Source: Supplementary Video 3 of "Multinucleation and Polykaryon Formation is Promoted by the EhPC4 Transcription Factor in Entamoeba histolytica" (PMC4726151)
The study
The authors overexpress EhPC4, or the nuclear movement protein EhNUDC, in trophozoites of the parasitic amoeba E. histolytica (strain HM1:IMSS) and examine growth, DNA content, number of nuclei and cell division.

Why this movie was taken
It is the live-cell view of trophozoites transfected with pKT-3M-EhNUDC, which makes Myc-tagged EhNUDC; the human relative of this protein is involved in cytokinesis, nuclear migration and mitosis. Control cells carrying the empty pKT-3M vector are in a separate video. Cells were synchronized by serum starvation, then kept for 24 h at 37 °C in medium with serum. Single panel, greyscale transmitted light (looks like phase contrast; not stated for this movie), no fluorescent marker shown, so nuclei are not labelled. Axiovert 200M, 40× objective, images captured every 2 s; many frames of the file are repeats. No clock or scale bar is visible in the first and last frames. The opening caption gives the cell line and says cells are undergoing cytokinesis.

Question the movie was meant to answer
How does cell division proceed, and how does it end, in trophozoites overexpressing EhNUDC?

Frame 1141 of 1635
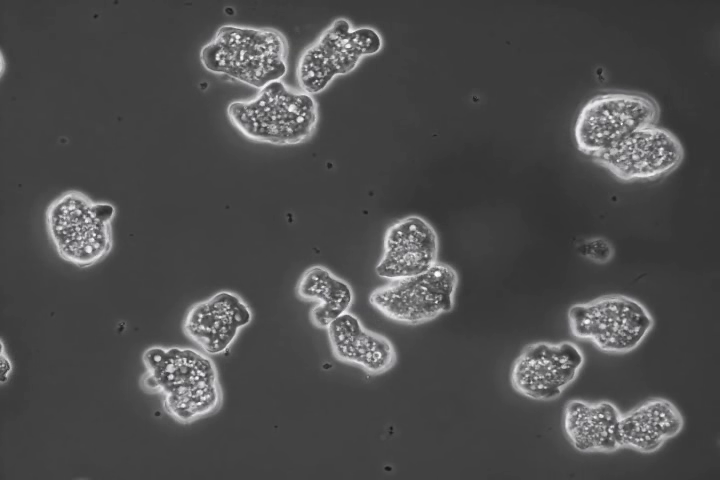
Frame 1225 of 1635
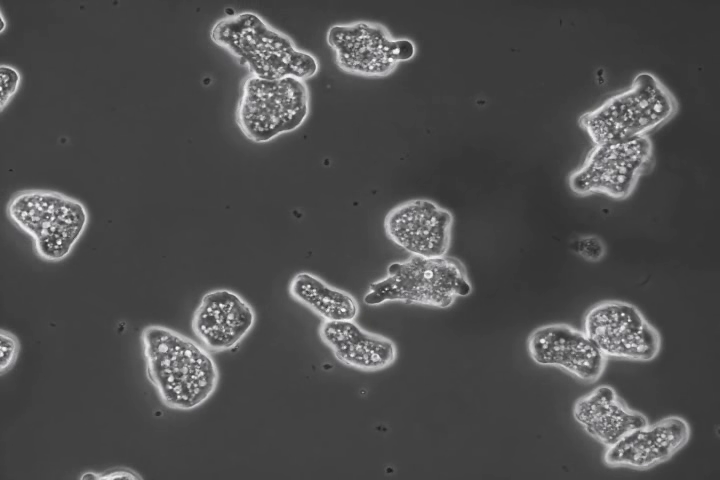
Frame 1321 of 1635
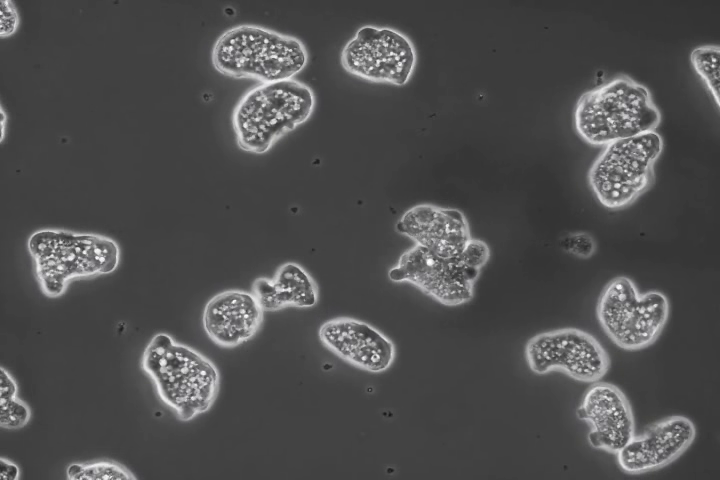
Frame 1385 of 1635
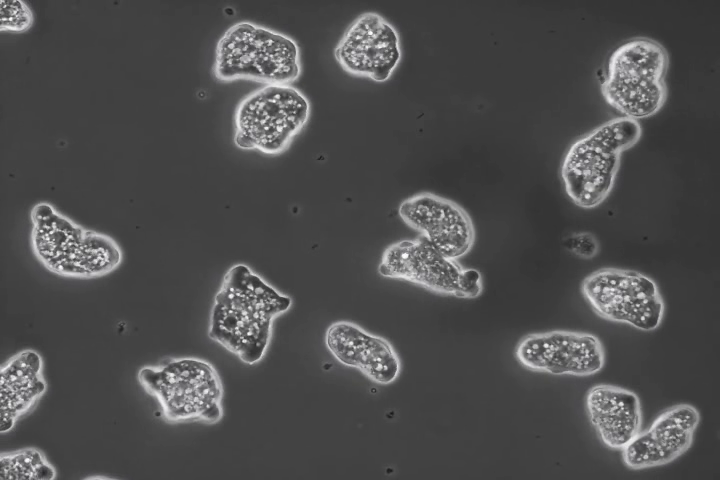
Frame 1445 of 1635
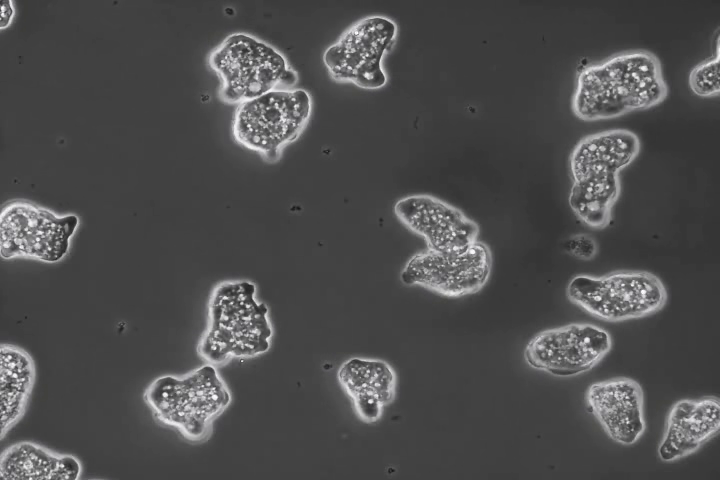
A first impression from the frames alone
The same cell fuses with its sister within seconds but not with an unrelated neighbour it touched for longer. The smaller daughter touches the former visitor from about 1141 through 1259 with a boundary still present, then separates by 1306. It touches its sister at about 1321 and loses the boundary at 1348-1351, after roughly 9 s of contact by the stated capture rate. The fused cell then touches the amoeba below at 1445 and does not merge with it. This is an internal comparison within one cell. I infer that fusion depends on more than contact time: a sister-specific surface, a membrane patch left by the old bridge, or a short post-division fusion-competent state shared by both sisters.

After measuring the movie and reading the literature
Separated sister amoebae re-fuse; neighbour contact did not
In one movie, a newly divided amoeba touched an unrelated neighbour for about a minute and came away intact, then merged with the sister it had visibly separated from about 12 seconds after touching it; a second movie shows a similar but less certain case.

The limits come first. There is one clean event and one ambiguous one, no membrane marker, no contact between new daughters of different mothers, and no sister re-meeting in the control movie. Preference for sisters is therefore not established.

Dividing Entamoeba histolytica pull apart on a thin bridge that is torn, sometimes with a neighbour's help. In the EhNUDC movie the bridge between an unequal pair tears at file frames 859-865, leaving a stub on each daughter. The smaller daughter then touches an unrelated amoeba in two episodes, the second without measurable gap from 1132 to 1288, about 52 s at 2 s per capture, and both cells part intact by 1300. The automatic border measure fails for part of this contact, so the evidence against fusion is the border by eye and the separation. At 1315 a bleb meets the sister. A bright border stands for about 12 s and is gone at 1351. Merged area starts 10% below the summed 6032 px and then comes close to it, and the body crawls as one cell to the end. That is fusion rather than overlap.

The first reader's facts hold with two corrections: contact begins at 1315, so the delay is nearer 12 s than 9 s, and the fused cell's touch on the amoeba below is too slight to count.

In the EhPC4 movie a pair with no visible thread for about 600 file frames meets at about 1621 and looks continuous by about 1641, while the larger sister had touched unrelated cells without merging. But its thread had faded and returned before, and the tether search fails its own positive control at 833. So 2 of 2 re-meetings ended in one cell, only one after a clear break.

The paper states that no fusion was seen. Its Fig. 4I draws bridge lines between separated EhNUDC cells that look like this event, which I infer. In the movie a border re-forms before it vanishes, which simple bridge regression would not predict. The nearest known result is 8 of 40 divisions in which an unsevered bridge contracted and the halves fused (PMC2659751); E. invadens fuses during encystation (PMC6079502). Visible severance followed by re-fusion, beside a longer non-fusing contact of the same cell, was not found in print in a limited search.

Seen: one cell had different outcomes with two partners, not explained by length or size of contact. Untested: why. A recent-division state in both partners, a bridge scar, kinship, the overexpressed proteins and plain chance all remain; with the clean case alone, chance is about 0.09 by a rough count.

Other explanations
1. Hidden bridge, so the merger is bridge regression. For: the authors draw a bridge between separated EhNUDC cells in Fig. 4I; in Video 2 a thread fades and returns. Against, main movie: tear with stubs on both cells, new contact by a bleb, bright border before it disappears. I did not run a tether search on the main movie between 871 and 1309. Probability 0.14 main movie, 0.45 Video 2. 
2. Overlap. For: merged area initially 10% below the sum. Against: area recovers, no border, one crawling cell for 47 captures. 0.03. 
3. Chance: every contact carries a small fusion risk. For: one clean event; hazard check near 0.09. 0.4. 
4. Recent-division state in both partners rather than kin. For: no division of the visitor was seen. Fits as well as kinship. 0.3. 
5. Scar or sticky patch at the old bridge. Untested; contact was by a new bleb whose relation to the scar is unknown. 0.15. 
6. Smaller daughter misidentified in the cluster. Against: tracked by eye at every capture from 910 to 1000, more sparsely to 1138. 0.05. 
7. Overexpression or imaging stress makes cells fuse. For: both cases are in overexpressing lines, none in control. Not separable. 
8. File splice: no frame-difference outlier in the main movie. Below 0.02.

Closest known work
Nearest: PMC2659751 (passages read): E. histolytica, 8 of 40 divisions not completed; the long thin bridge was not severed, contracted, and the two halves fused. Same: the two halves become one cell again. Left as new: visible severance, about 150 s apart, a border that re-forms then vanishes, and a longer non-fusing contact of the same cell with a neighbour. 
PMC6079502 (passages read): E. invadens giant cells form by repeated fusion during encystation; E. histolytica live imaging did not show fusion. Different species and state, no sister test. 
PMC10543420 (passages read): review; E. histolytica multinucleation put down mainly to failed cytokinesis. 
PMC4726151 (source, read): reports no fusion. 
PMC7374626, PMC6562445: not opened, search openings only.

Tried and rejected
Backward watershed tracking of the visitor contact failed (zero areas); replaced by forward tracking. A ridge-contrast test of the visitor border was unreliable at 1144-1162 and did not support the border there. A looser segmentation merged cells. Tether search in Video 2 found none at sampled frames after 985, but the same view also shows none at 833, so it failed its own positive control. Literature searches on sister re-fusion in amoebae, Dictyostelium and mammalian cells gave no match in the lists seen; a kin-recognition search was not run because calls ran out.

